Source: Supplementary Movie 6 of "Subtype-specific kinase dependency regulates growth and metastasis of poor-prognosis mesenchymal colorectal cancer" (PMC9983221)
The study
The authors compare molecular subtypes of human colorectal cancer and test what the kinase PAK2 does in cell lines of the mesenchymal subtype, CMS4. PAK2 acts downstream of the Rho GTPases RAC and CDC42.

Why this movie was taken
It compares living cells of the CMS4 line MDST8 with and without PAK2. Top row: wild type (WT). Bottom row: a CRISPR-Cas9 PAK2 knock-out (KO). Each row shows a selected region of a larger recording, with channels split: left, Lifeact-GFP (actin filaments) in grey; middle, paxillin-mCherry (focal adhesions) in grey; right, the merge, with Lifeact green and paxillin magenta, so overlap looks white. Imaging is by TIRF microscopy (60x/1.49 NA oil objective), which shows only the part of the cell close to the glass. One image was taken every 30 s; the printed clock (minutes:seconds) runs from 00:00 to 62:30. No scale bar is shown in the frames.

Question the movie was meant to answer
How do actin and focal adhesions behave over time at the cell edge in cells with and without PAK2, and where do the focal adhesions sit relative to the edge?

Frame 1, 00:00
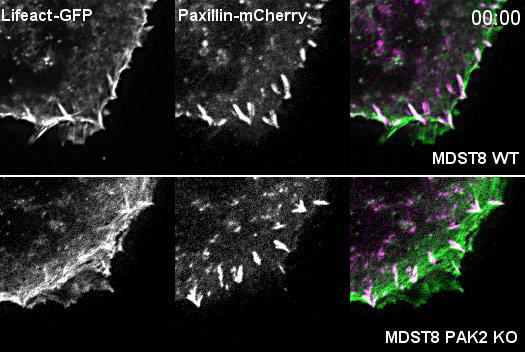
Each row follows the edge of one MDST8 cell, where actin assembly pushes the membrane forward and adhesions hold it to the glass. In migrating cells generally, RAC and CDC42 drive branched and bundled actin at the front. Integrin complexes containing paxillin link that actin to the matrix, maturing under myosin pull or disassembling so that the edge can move on. PAK kinases act below these GTPases on actin, myosin and adhesion turnover, so the knock-out asks whether PAK2 sets where adhesions form and how the edge advances.

The wild-type cell starts with a mostly narrow actin rim, concave between anchor points, and elongated paxillin adhesions sitting on or just behind it, pointing roughly outward. This suggests a contractile edge strung between adhesions. At the corner, one small, ribbed actin sheet, probably a lamellipodium, reaches past them with almost no paxillin in it.

The PAK2 knock-out cell carries a wider actin zone, with bundles running along the edge and a ragged sheet beyond. Many of its adhesions lie within or behind this zone, leaving an actin-rich margin ahead, although a few still anchor pointed corners. One frame of one cell each cannot show whether the knock-out edge has outrun its adhesions or is retracting.

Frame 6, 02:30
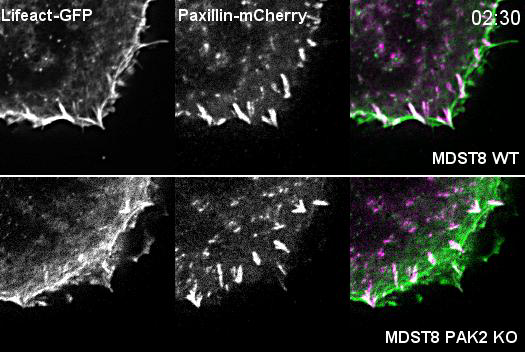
Both cells probe outward with short-lived protrusions while their main adhesions stay in place, so actin turns over far faster than the anchorage beneath it. In the wild type, the ribbed corner sheet shrinks to a few spikes within a minute and is gone by 02:30. Small tufts and a long filopodium-like spike then appear on the adjacent side. None of these visibly gains a paxillin adhesion, and the edge stays strung between its existing ones, which fits myosin tension on the rim, though myosin is not labelled.

The knock-out's sheet also comes and goes, breaking into patches, while its actin bundles persist. By 02:30 an actin arc lies beyond the edge across a dark gap. It is probably the tip of a new sheet touching the glass, with the membrane behind it arched out of TIRF range. Neither cell has gained lasting ground, so the knock-out's margin ahead of its adhesions is partly transient ruffling rather than settled advance.

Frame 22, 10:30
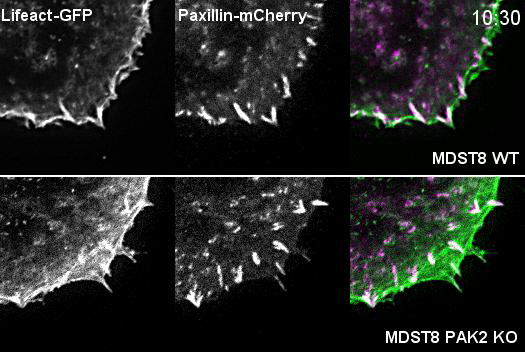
The knock-out cell now turns part of its repeated probing into held ground, while the wild-type edge keeps probing without advancing. In the knock-out, the 02:30 sheet collapses, then a faint, patchy sheet spreads out around 05:00 to 06:30 and breaks up. By 08:00 to 10:30 continuous actin fills the bay between the old edge bundle and the pointed corners, and the bundle stands out less. Two young adhesions assemble here: a paxillin dot at the lower corner has become a thin streak by about 04:00, and another streak follows a new spike beside it from about 07:30. These contacts probably hold the membrane out, with tension bowing the edge inward between them, and show that new adhesions can form without PAK2. The larger adhesions barely move and now lie farther behind the edge, so its adhesion-poor margin is more than the transient ruffling I suggested earlier.

Wild-type tufts and spikes again vanish within minutes. Its rim adhesions persist, while a small one just behind the lower edge shrinks to a dot, so adhesions can disassemble with PAK2 present. Whether PAK2 loss causes the difference cannot be judged from one cell each.

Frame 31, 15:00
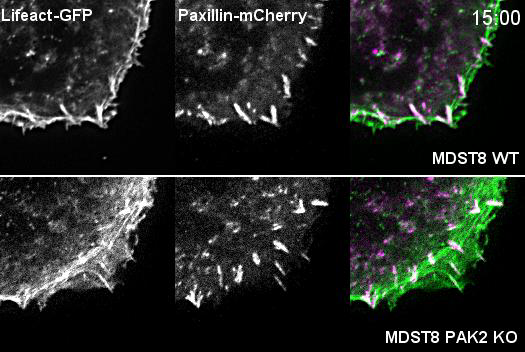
The knock-out cell takes another step outward by pushing new sheet past its old edge and leaving that edge inside as bundled actin. Faint actin first appears beyond the edge, detached, at 12:00. By 13:00 to 14:00 ragged sheets surround the pointed corners and spread into the bays between them, probably through branched assembly. At 15:00 sheet still fills the bay beside the lower corner, and the former concave edge persists behind it as an arc. Nearly straight bundles also run between adhesions farther up, probably under tension. The thin corner adhesions hold their positions while the sheet spreads around them, with little paxillin in the new margin, so protrusion here outpaces adhesion assembly. Whether this ground will be kept is not yet clear.

The wild-type cell sends out long spikes at 12:00 and a tuft at 13:00 to 13:30, all soon lost. Only a short, spiky fringe extends past its rim at 15:00, and its main adhesions remain at or just behind the edge.

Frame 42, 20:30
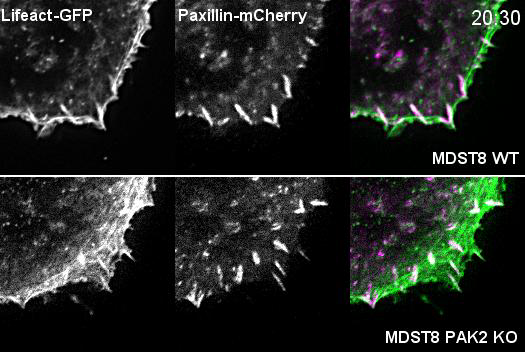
The knock-out cell loses part of its newest sheet and then probes the same bay again, so its advance proceeds in cycles. The sheet becomes ragged and gapped at 16:00 to 17:00. By 18:00 the edge bows inward between the corner contacts, though it still lies somewhat ahead of the arc left inside at 15:00, so some ground is kept. Thin paxillin streaks stay at both corners throughout, so they probably pin the membrane while tension pulls in the unanchored stretch. At 19:30 to 20:30 actin partly refills the bay and detached streaks appear beyond it, probably another sheet touching the glass in places. The inner arc has blurred into a broader meshwork, suggesting that bundle was remodelled.

The wild-type cell extends a ragged fringe at 18:00, a corner tuft at 19:30 and another at 20:30; the first two quickly vanish. Small paxillin dots behind its lower rim disappear, while a patchy cluster sharpens into an elongated streak at the rim, consistent with selective maturation under tension.

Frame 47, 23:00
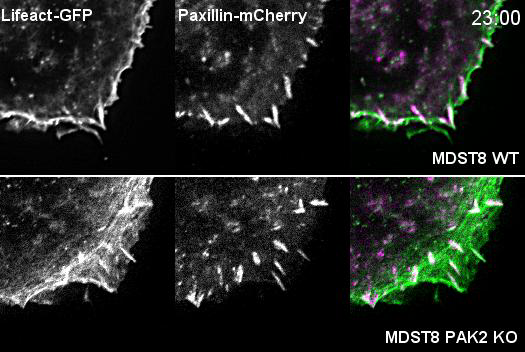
The knock-out cell now advances on the flank where thin adhesions already stand out, while the neighbouring bay pulls taut again. Between the upper corner and the middle spike, small sheets appear at 21:30 and merge by 22:30 to 23:00, so the scalloped edge becomes almost continuous. The spike's paxillin streak hardly moves and ends up mostly surrounded by actin sheet. The new margin shows no obvious new adhesions, which again suggests that actin assembly extends the membrane past older contacts before new ones mature. In the lower bay, patchy sheet spreads at 21:30 to 22:00. A sharp concave bundle then spans the corner adhesions, with only faint detached actin beyond it, probably because tension wins where nothing anchors the membrane.

The wild-type cell's tufts still fail within a minute or so. At 23:00 it throws out an actin arc across a dark gap, like the knock-out's at 02:30, so partly lifted sheets do not require PAK2 loss. Its main adhesions stay at the rim.

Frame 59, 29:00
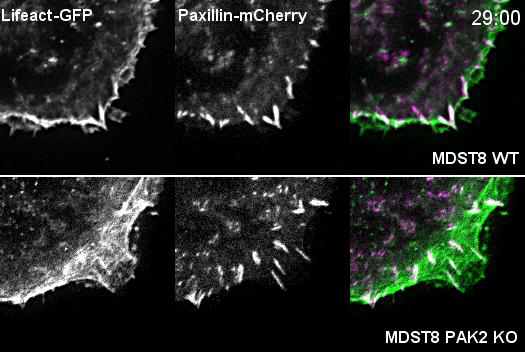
The knock-out cell loses the flank it had just gained, showing that pushing past adhesions does not by itself secure ground. Sheet still fills the stretch between the upper corner and middle spike at 24:00, but by 25:00 it is perforated and patchy. By 27:00 the edge bows deeply inward between the two contacts, so the advance I described at 23:00 was transient there. Detached actin beyond the edge at 28:00 to 29:00 probably marks lifted or renewed sheet. The outer ends of both paxillin streaks stay put, probably resisting the inward pull while the poorly anchored margin collapses. The middle-spike streak even brightens and lengthens inward, as expected of an adhesion maturing under tension. By 29:00 a rounded sheet spans the shorter gap between the spike and lower corner, so protrusion has shifted sideways along the edge rather than stopped.

The wild-type cell's arc is gone by 24:00. A ragged fringe with a corner sheet appears at 28:00 and shrinks by 29:00, when another small sheet extends on the adjacent side. Its corner adhesions persist, again leaving its rim without net advance.

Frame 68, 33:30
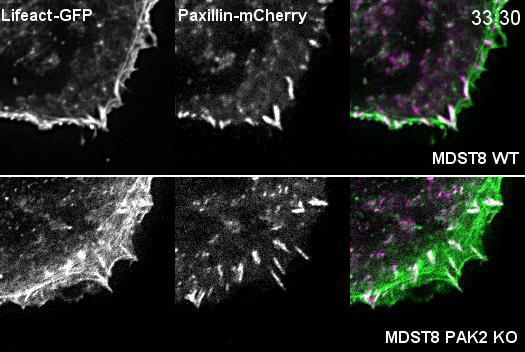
The knock-out cell redistributes protrusion along its edge, regaining the flank it lost by 27:00 while giving up the sheet between the middle spike and lower corner. Actin starts refilling the flank by 30:00, and by 33:00 to 33:30 only shallow scallops remain. The spike-to-corner sheet becomes perforated, then collapses by about 32:00 into a taut concave edge. In the lower bay, patchy sheet spreads past the arc from 30:30, leaving that bundle inside the cell by 33:30. The corner and spike paxillin streaks barely move through all of this, so the same contacts probably serve both as footholds for new sheet and as pinning points when tension wins. The new margins still gain no clear adhesions.

The wild-type cell sends long, sometimes forked spikes from its lower corner and adjacent side, and all are brief. One elongated adhesion behind its lower rim shortens to a small remnant at the edge, probably by disassembly of its inner end, while the corner adhesions persist.

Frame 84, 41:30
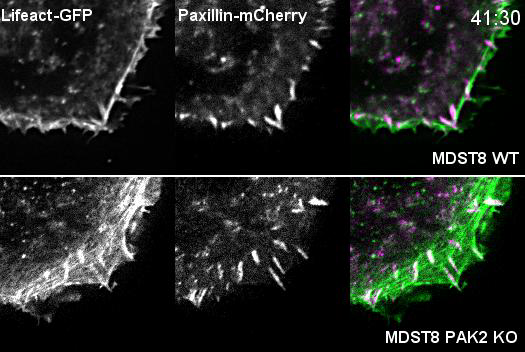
The knock-out cell keeps ground in the lower bay while losing the flank again. In that bay, the edge that was an inner arc at 33:30 is passed by sheet that fills in by about 39:00. By 41:30 a flatter actin bundle spans the bay farther out, with detached actin beyond it, so part of this sheet was probably consolidated into a new contractile edge. The flank's sheet breaks up from 35:00, and by 39:00 to 40:00 a thick concave bundle hangs between upper corner and spike, probably tension drawing in the unanchored margin. By 41:00 patchy actin probes the bay ahead of it again. A sheet between spike and lower corner fills and fails within a few minutes, while new sheet passes the upper corner adhesion by 41:30. The thin paxillin streaks keep their places.

The wild-type cell becomes more protrusive along its lower rim: fans and long spikes peak at 37:30, mostly collapse by 39:00, then return as a low ribbed fringe. Its older adhesions stay behind this fringe, so an adhesion-poor margin can form transiently with PAK2 present. Within the fringe, however, a faint new paxillin streak is visible just outside the corner adhesion by 41:30, so repeated probing here appears to seed a contact.

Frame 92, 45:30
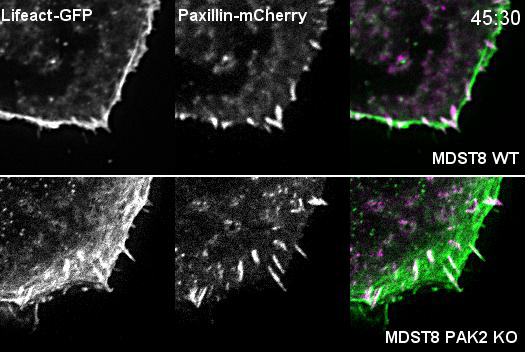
Both cells pull in most of their surplus sheet, but each also keeps a young adhesion. In the knock-out, patchy sheet ahead of the thick concave flank bundle fills the bay between 42:00 and 44:30. By 45:00 to 45:30 the edge there is nearly straight, with actin strands left inside. The sheet that had passed the upper corner adhesion withdraws, so that advance was transient. Both contacts hold their places, and their paxillin-bearing tips now project beyond the main actin margin. Adhesions can therefore also sit at the very edge without PAK2. The lower-bay bundle bows inward by 43:00 and stays curved, with beaded actin beyond it, so tension still works against consolidation there. Farther along, a long spike stands beside a thin sheet, and a faint paxillin dot marks the spike's outer part from about 44:00, probably a nascent adhesion.

The wild-type cell's fringe breaks into forked tufts, then collapses almost completely by 45:30. The new paxillin streak beside its corner survives this and becomes clearer, lying on the smooth, actin-rich rim alongside the older adhesions. Contraction has probably overtaken protrusion for now, but one product of the fringe remains.

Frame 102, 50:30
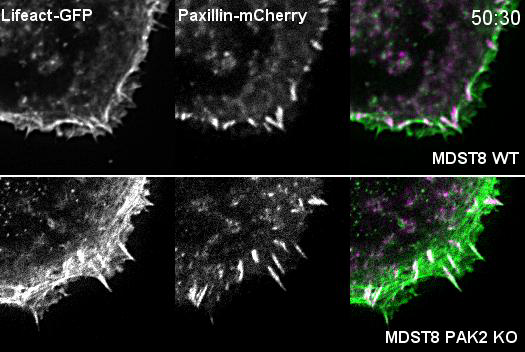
The knock-out cell loses its lower bay to tension while strengthening a foothold farther along. By 47:00 the bay's edge is a strong concave bundle, which draws deeper by 48:00 to 50:30. The corner's paxillin streak stays put, so the edge retreats alongside it and leaves the adhesion as a projecting spike. The outer bundle I called partly consolidated at 41:30 was therefore not lasting.

Farther along, the long spike shortens and bends by 47:00 but does not disappear, and its base broadens into sheet by 48:00. Its small paxillin dot persists through this change and has extended into a faint, thin streak by 50:30, so the outer part of the spike probably stays attached and the young adhesion grows inward from it. Patchy sheet spreads beside it. The flank bows inward at 47:00 to 48:00, then small sheets partly refill it and extend between middle spike and corner.

The wild-type cell resumes protrusion: side spikes peak near 47:00 and withdraw by 49:00, then a scalloped, ribbed sheet rounds its corner by 50:30. Its old rim remains behind as an actin arc on unmoved adhesions, so this step outward does not need PAK2 loss.

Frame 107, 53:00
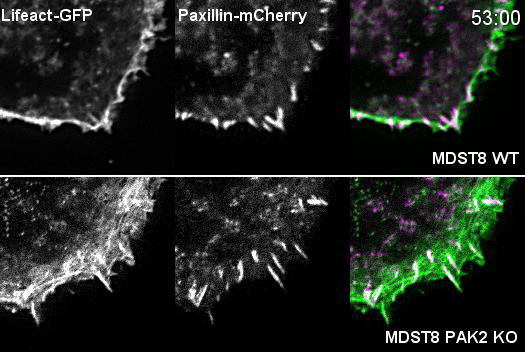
The wild-type cell abandons its newest sheet almost at once, while the knock-out keeps sheet around several of its contacts. The wild-type sheet turns ragged by 51:00, leaves only two clear spikes along the lower rim at 51:30, and is gone by 52:30. The rim again runs smoothly between adhesions that have not moved. The step outward I described at 50:30 was therefore transient, probably because no adhesion formed in it before its actin disassembled or lifted away. Protrusion shifts to the adjacent side, where spikes at 51:30 to 52:00 give way to small tufts.

In the knock-out, sheet thickens along the flank and by 53:00 extends past the edge near the upper corner, whose paxillin streak stays in place. Sheet between middle spike and lower corner fills by 52:00, then partly withdraws. The lower bay stays concave. The farther spike keeps its paxillin streak, now somewhat clearer, and its actin looks thicker, supporting a young adhesion that is strengthening.

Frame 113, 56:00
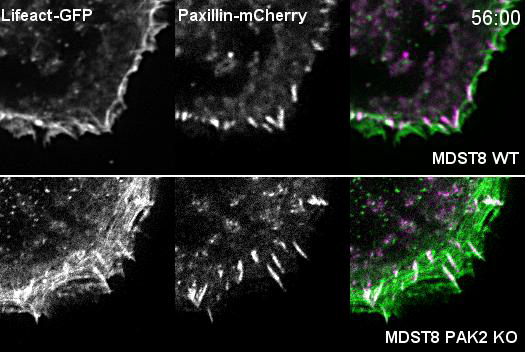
The knock-out cell re-expands into its lower bay, now bounded by the lower corner adhesion and the younger adhesion on the farther spike. Small actin patches pass the concave bundle at 53:30, sheet fills much of the bay by 54:00, and by 56:00 it spans the two contacts and surrounds most of the farther spike. Both paxillin streaks hold their places, so that spike probably now serves as a second foothold. The old bundle stays inside as an arc, with roughly parallel strands and dark gaps ahead of it, probably newly bundled actin or membrane lifted off the glass. No clear adhesions form in the sheet, so it could still collapse. The flank only flickers: a sheet loop beside the middle spike at 55:30 is gone 30 s later.

The wild-type cell extends side spikes and a low fringe at 54:00, withdraws them, then throws out a scalloped, ribbed fringe along its lower rim between 55:30 and 56:00. Its adhesions stay behind on the old rim, showing again that actin can briefly outrun adhesions with PAK2 present.

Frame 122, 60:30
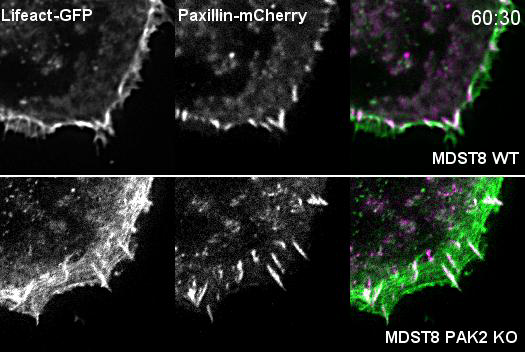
The knock-out cell loses the outermost part of its new lower-bay sheet but keeps some ground, now held between the lower corner adhesion and the farther spike. The sheet persists to 57:30. By 58:00 gaps open within it and stray actin lies beyond, so the margin is probably lifting or disassembling. Actin then refills the bay, and by 60:30 a taut concave bundle forms the edge, slightly outside the 56:00 inner arc and with meshwork behind it. Tension has probably reshaped surviving sheet into a new edge, though earlier bundles here did not last. Both contacts keep their paxillin streaks. A sheet beside the middle spike fills at 57:30 and soon withdraws. Farther inside, one adhesion becomes fainter and more irregular as its actin weakens, possibly early disassembly.

The wild-type cell's fringe becomes long spikes at 57:00, mostly gone by 58:00. A ribbed fringe and forked corner tuft return by 60:30, but its rim adhesions do not move.

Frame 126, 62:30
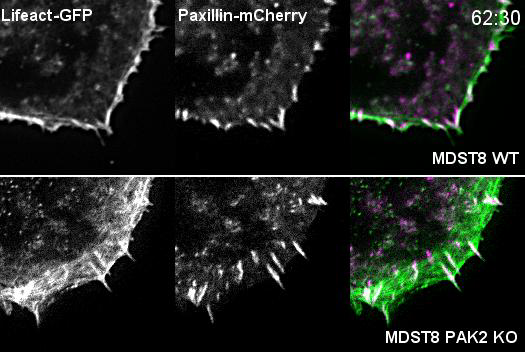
The knock-out cell ends by making its lower bay shallower, while the wild-type cell again withdraws to its anchored rim. In the knock-out, detached actin appears beyond the bay at 61:30. By 62:00 an actin arc runs between the lower corner and the farther spike across a dark gap, and by 62:30 meshwork fills most of that gap behind a ragged edge. Membrane lifted off the glass has probably settled back as new actin assembled. The small gap between the middle spike and lower corner also fills. The paxillin streaks hold still, with their tips projecting past the margin, so these contacts still look like pinning points. They are much longer and brighter than when they formed, having grown inward from the edge. The latest gain remains untested.

The wild-type fringe fragments by 61:30 and is gone by 62:30, leaving one thin spike near the corner. Over the movie, both cells probe past stable adhesions. The knock-out keeps modest ground around several edge contacts, whereas the wild type keeps at most a narrow strip beside the one new adhesion near its corner. One cell each cannot show that PAK2 loss is the cause.

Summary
Actin assembly pushes the membrane out, and paxillin adhesions fix points along it to the glass. Tension, probably from myosin, draws in the stretches between them.

The wild-type cell repeatedly sends out tufts, spikes and ribbed fringes (for example 28:00, 37:30, 50:30, 56:00) but loses them within minutes. Its rim at 62:30 still runs between edge contacts. Its apparent outward shift is field drift: extracellular debris and the cell's adhesions move by nearly the same amount. The one lasting change is a short adhesion that appears beside the corner around 41:30, with at most a narrow strip of new edge.

The PAK2 knock-out cell keeps a broad actin zone. Its sheets spread around contacts (15:00, 23:00, 33:30, 56:00) and often collapse to concave bundles (27:00, 50:30). Young adhesions form at pointed sites: the lower corner (by 04:00), the middle spike (from 07:30) and the farther spike (a dot at 44:00, a streak by 50:30). Their outer ends stay nearly fixed while they brighten and lengthen inward, by about a third at the corner and about threefold at the farther spike. Net gain is modest: the flank moves out by less than half an adhesion's length, and the lower bay's edge at 62:30 lies no farther out than the ragged sheet at 00:00.

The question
The movie answers this partly. In the wild type, adhesions lie on or just behind a narrow actin rim, with actin reaching past them only briefly. In the knock-out, many lie inside or behind a wider actin zone, while others mark projecting spike tips (45:30, 62:30). Measured from each elongated adhesion's outer tip to the actin edge, the median distance is about 1.8 times larger in the knock-out, with overlapping ranges. In the full recordings of these cells it is only about 1.2 times larger, so the selected region exaggerates the contrast. In both cells sheets change within minutes while most large adhesions outlast them. The wild-type region belongs to one of two neighbouring rounded cells, the knock-out region to the convex edge of a single, larger crescent-shaped cell, so shape and context also differ. With one region per genotype and no rescue, PAK2 cannot be assigned as the cause. The study's Hutu-80 recordings, again one cell each, also show adhesions farther behind the edge in the knock-out.

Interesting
1. In the knock-out, edge adhesions grow inward from fixed outer ends while sheets cycle around them, and an older adhesion behind the middle spike dwindles. In rat fibroblasts, filopodial adhesions mature only where the nearby lamellipodium cycles between protrusion and retraction (PMC4167701), so the cycling may itself build these anchors. I am sure of the growth, less of the link. Track many adhesions with myosin-X, and block myosin light chain kinase.

2. In the wild type, a long lower-rim adhesion loses about 60% of its length from its inner end near 30:30, whereas the knock-out's young adhesions extend inward. PAK2 might limit inward growth or promote inner-end loss, but that is a guess. PAK2 is enriched in focal adhesions of HeLa cells and has been proposed to be needed for their assembly (PMC6868145); here adhesions still assemble without it. Measure paxillin turnover at each end, with PAK2 rescued or kinase-dead.

3. Actin arcs appear beyond dark gaps in both cells (02:30 and 62:00 in the knock-out, 23:00 in the wild type). Sheets may arch off the glass and land again. I am moderately confident; sparse actin could also explain the gaps. Add a membrane marker and image by interference reflection or variable-angle TIRF.

